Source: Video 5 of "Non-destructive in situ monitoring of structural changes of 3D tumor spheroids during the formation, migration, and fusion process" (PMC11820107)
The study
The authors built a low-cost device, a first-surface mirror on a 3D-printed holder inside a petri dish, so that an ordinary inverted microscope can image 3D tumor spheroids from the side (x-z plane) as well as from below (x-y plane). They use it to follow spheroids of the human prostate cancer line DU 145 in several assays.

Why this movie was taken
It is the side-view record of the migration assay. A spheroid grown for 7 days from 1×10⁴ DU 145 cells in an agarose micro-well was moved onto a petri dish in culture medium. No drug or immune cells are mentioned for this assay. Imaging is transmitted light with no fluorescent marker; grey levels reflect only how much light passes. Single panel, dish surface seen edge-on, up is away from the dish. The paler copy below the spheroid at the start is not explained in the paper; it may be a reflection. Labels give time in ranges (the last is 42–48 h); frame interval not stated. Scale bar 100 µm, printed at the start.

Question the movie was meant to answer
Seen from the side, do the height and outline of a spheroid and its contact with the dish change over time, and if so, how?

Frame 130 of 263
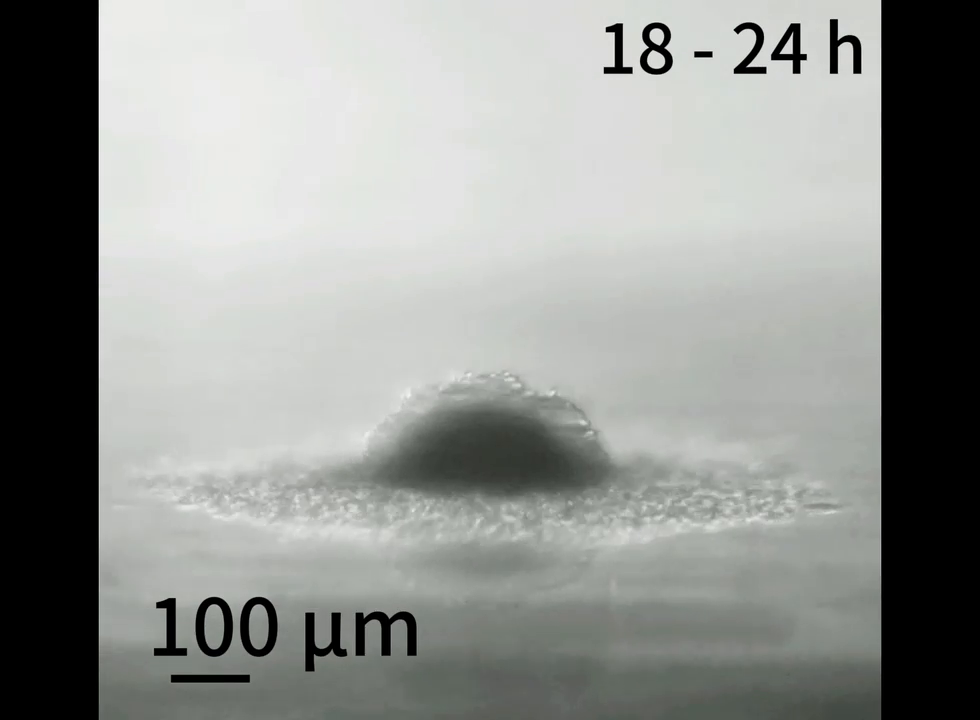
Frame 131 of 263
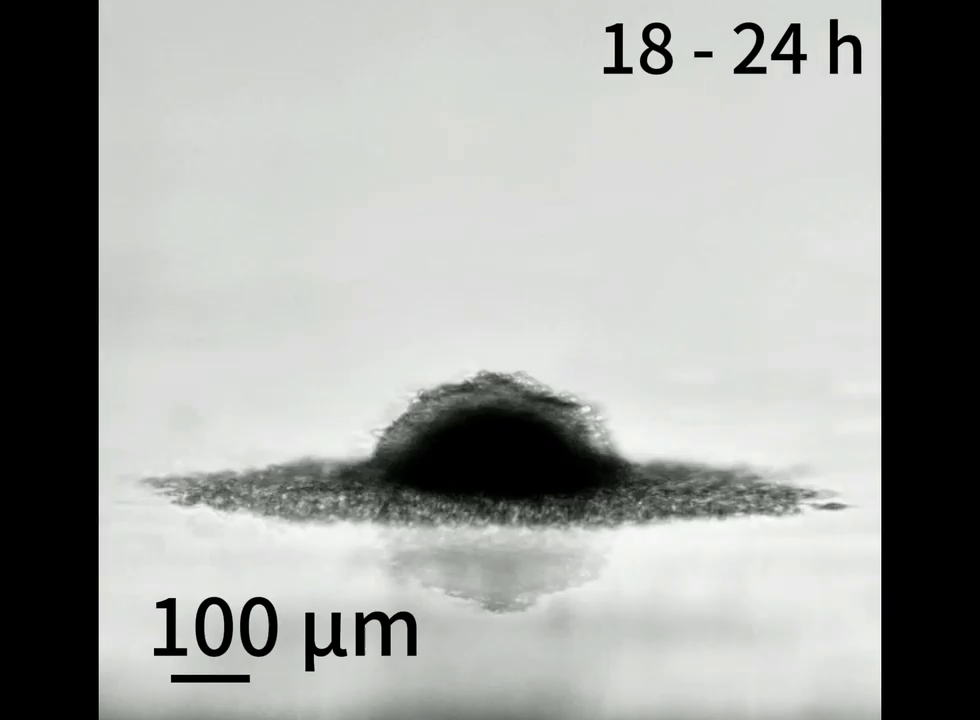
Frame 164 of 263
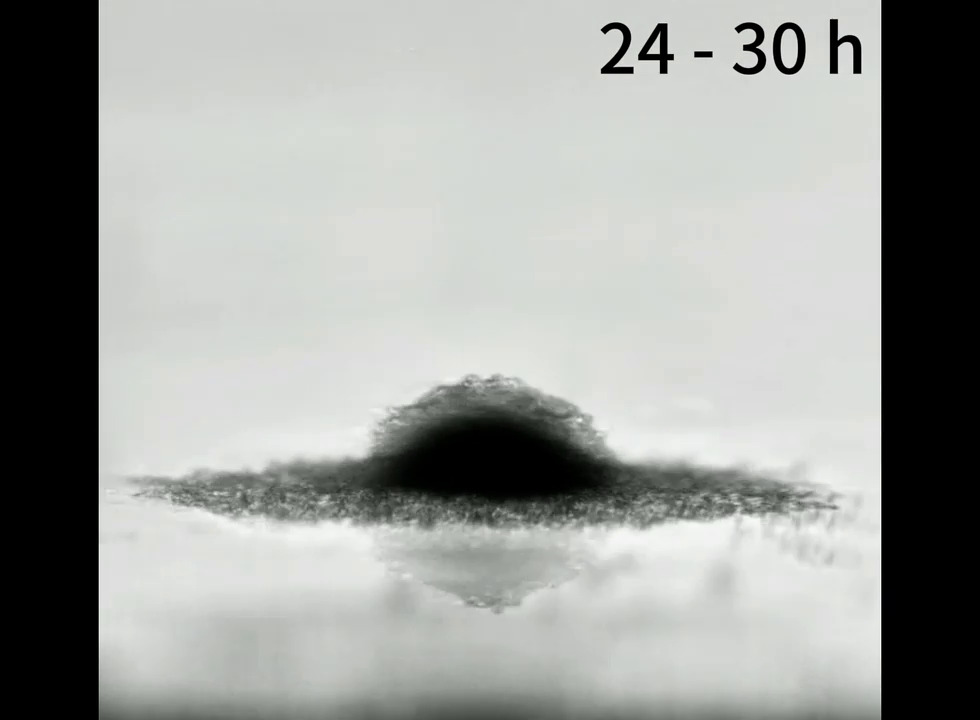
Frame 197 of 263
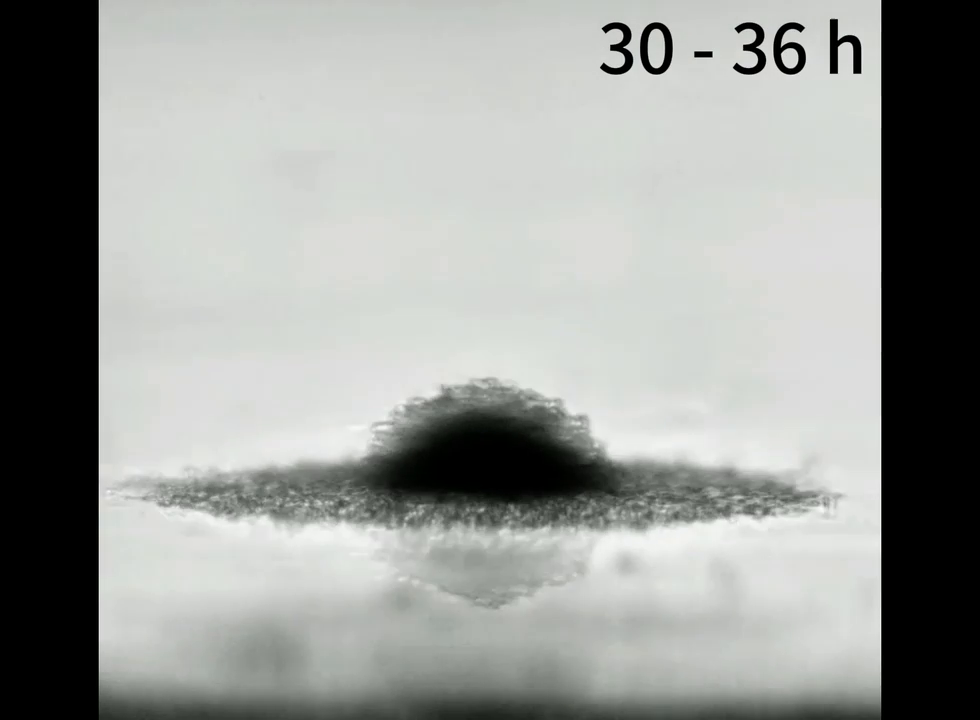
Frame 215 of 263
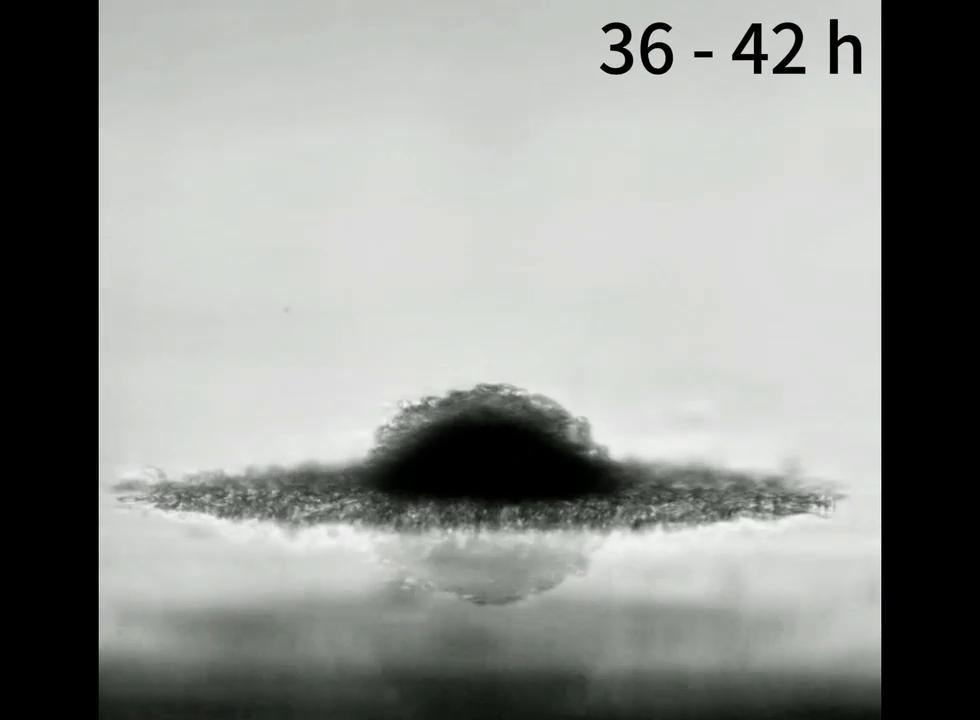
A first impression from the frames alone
Spreading stalls while a multilayered dome survives. Seen: the sheet passes twice the dome's width within 0-6 h, approaches three times by 18-24 h, then hardly advances through 42-48 h, while a dome about 0.45 times as high as wide remains. A reservoir of stacked cells is therefore still present when outflow becomes too small to see. Inference: cohesion and contractility may balance edge traction (partial wetting), the core cells may be unable to flow or be dead, or sheet crowding may block outflow. Limits: the sheet nearly fills the view, with one tip close to its edge, and the frame interval is not stated.

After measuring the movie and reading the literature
One tumour cell sheet slows, dome remains
In one filmed ball of prostate cancer cells, the sheet it sent out over the dish spread quickly for about 12 hours and had nearly stopped by about 24 hours, inside as well as at the one edge that can be checked, while a dome of stacked cells stayed in the middle; the paper's own measurements of three other spheroids show no such stop.

This is one spheroid in one movie, and no test of cause could be run. The only comparison available, the paper's own three spheroids, speaks against a general stall.

A DU 145 spheroid settles on a dish, sends out a flat sheet of cells and sinks into a dome. The first reader said that the sheet stalls after about a day while a dome remains. In this spheroid the sheet widened to about 670 µm in 6 h and about 910 µm by 21-24 h, then gained only about 4-9% over the next day, although late widths are lower bounds. The right margin, with free dish ahead, stayed within 835-862 px in 63 of 66 late frames and never reached the field border. Stricter thresholds lost the blurred tip, giving 52 and 26 of 66. The left margin crept outward some 30 µm and then ran into the field edge, so a complete stop is not shown there.

The sheet interior slows as well. Matched texture moved about 26 µm/h in the first 6 h, 12 at 6-12 h, about 9 until 21 h and 2.3-2.7 after 24 h. Blurring the images did not change this, and known shifts were recovered in every period. The late value is near the measuring floor. Motion is thus lost across the sampled sheet, gradually and from early on. The dome changes little.

The source paper already presents the lasting dome and levelling height in Figure 4C and 4E. Figure 4B, from three spheroids, plots total width still rising from about 1650 µm at 28 h to 2280 at 40 h and about 3000 at 88 h. A dome can therefore persist while spread continues. That figure has internal scale inconsistencies and may count scattered cells, so the comparison is inexact.

My leading reading, inferred at about 40%, is a near-arrest peculiar to this specimen or its filming: the Methods describe incubated dishes inspected every 12 h, whereas filming of Video 5 is not described. Sheet maturation or jamming (25%), partial wetting (15%), uncounted sparse cells (15%) and a dead core (5%) remain open.

The nearest opened paper, PMC12442610, describes spheroids wetting a substrate with a central cap and thin film, and declining speed as a monolayer forms. What is left is one more example in another cell line, stopping sooner for unknown reasons. Sister dishes, one filmed and one kept dark until 48 h, in a wider field with a viability stain, would decide the leading question.

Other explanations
All untested.
Sheet maturation or jamming, about 25%. For: gradual slowing in the interior. Against: a free edge should relieve crowding; density was not measured.
Partial wetting (cohesion and contractility balancing traction), about 15%. For: lasting dome; height also levels in Figure 4E. Against: a force balance at the edge need not still the interior, and Figure 4 shows a dome persisting while total width grows.
Different quantity counted, about 15%: Figure 4B may include sparse cells ahead of the dense sheet, invisible or out of focus edge-on. For: scattered dots fill the 100 h bottom view; one cell leads the right tip in frame 131; faint haze passes the tip in frame 262. Against: interior motion falls too.
Dead or immobile core, about 5%. Against: the dark core was present during fast spreading and darkness depends on thickness.
Field clipping: rejected for the dense right margin (0 of 66 frames at the border), not rejected for the late left margin.
Blur or fixed-pattern matching as the cause of apparent slowing: disfavoured by the blur and shift controls.

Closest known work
Nearest opened outside the source: PMC12442610 (passages). Breast MCF10.DCIS.com spheroids on fibronectin; controls keep a central cap early with a foot and thin film, are likened to contractile drops in partial wetting, and reach a monolayer only much later; in RAB5A-expressing spheroids speed rises then declines steadily as the monolayer forms. Same: cap with film, and declining speed during spreading. Differs: cell type, coating, and spreading completes. Left as new: only one DU 145 side-view example of near-arrest with a dome remaining, cause unknown.
PMC11820107 (source, opened): same assay; persistent dome and slowing spread plotted; sheet growth continues after 24 h.
PMC11908352 (preprint, passages): spheroid wetting, and jamming in dense monolayers.
PMC11942067 (passages): stem cell spheroids; area ratio at 24 h only, no side view.
PMC13328156 (passages): possible harm from brightfield time-lapse in follicles.
PMC11378474 (not opened, abstract opening seen): jamming versus extrusion.

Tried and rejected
Dark-threshold core height and area: unusable after frame 220. Foreshortened depth of the sheet as an independent spreading measure: failed, so spread toward or away from the mirror is untested. Edge thresholds 0.03 and 0.04: unstable late. Detector without border exclusion: locks onto the field border, replaced in a check. Lag-6 matching: too decorrelated. Zero-shift correlation: sheet exceeds cell-free background, so persistence is not only fixed pattern. Blur as the cause of slowing: tested, disfavoured. Video 4 as a rig-health control: its texture also steadies (0.48 to 0.79), which could be compaction or lost motility.

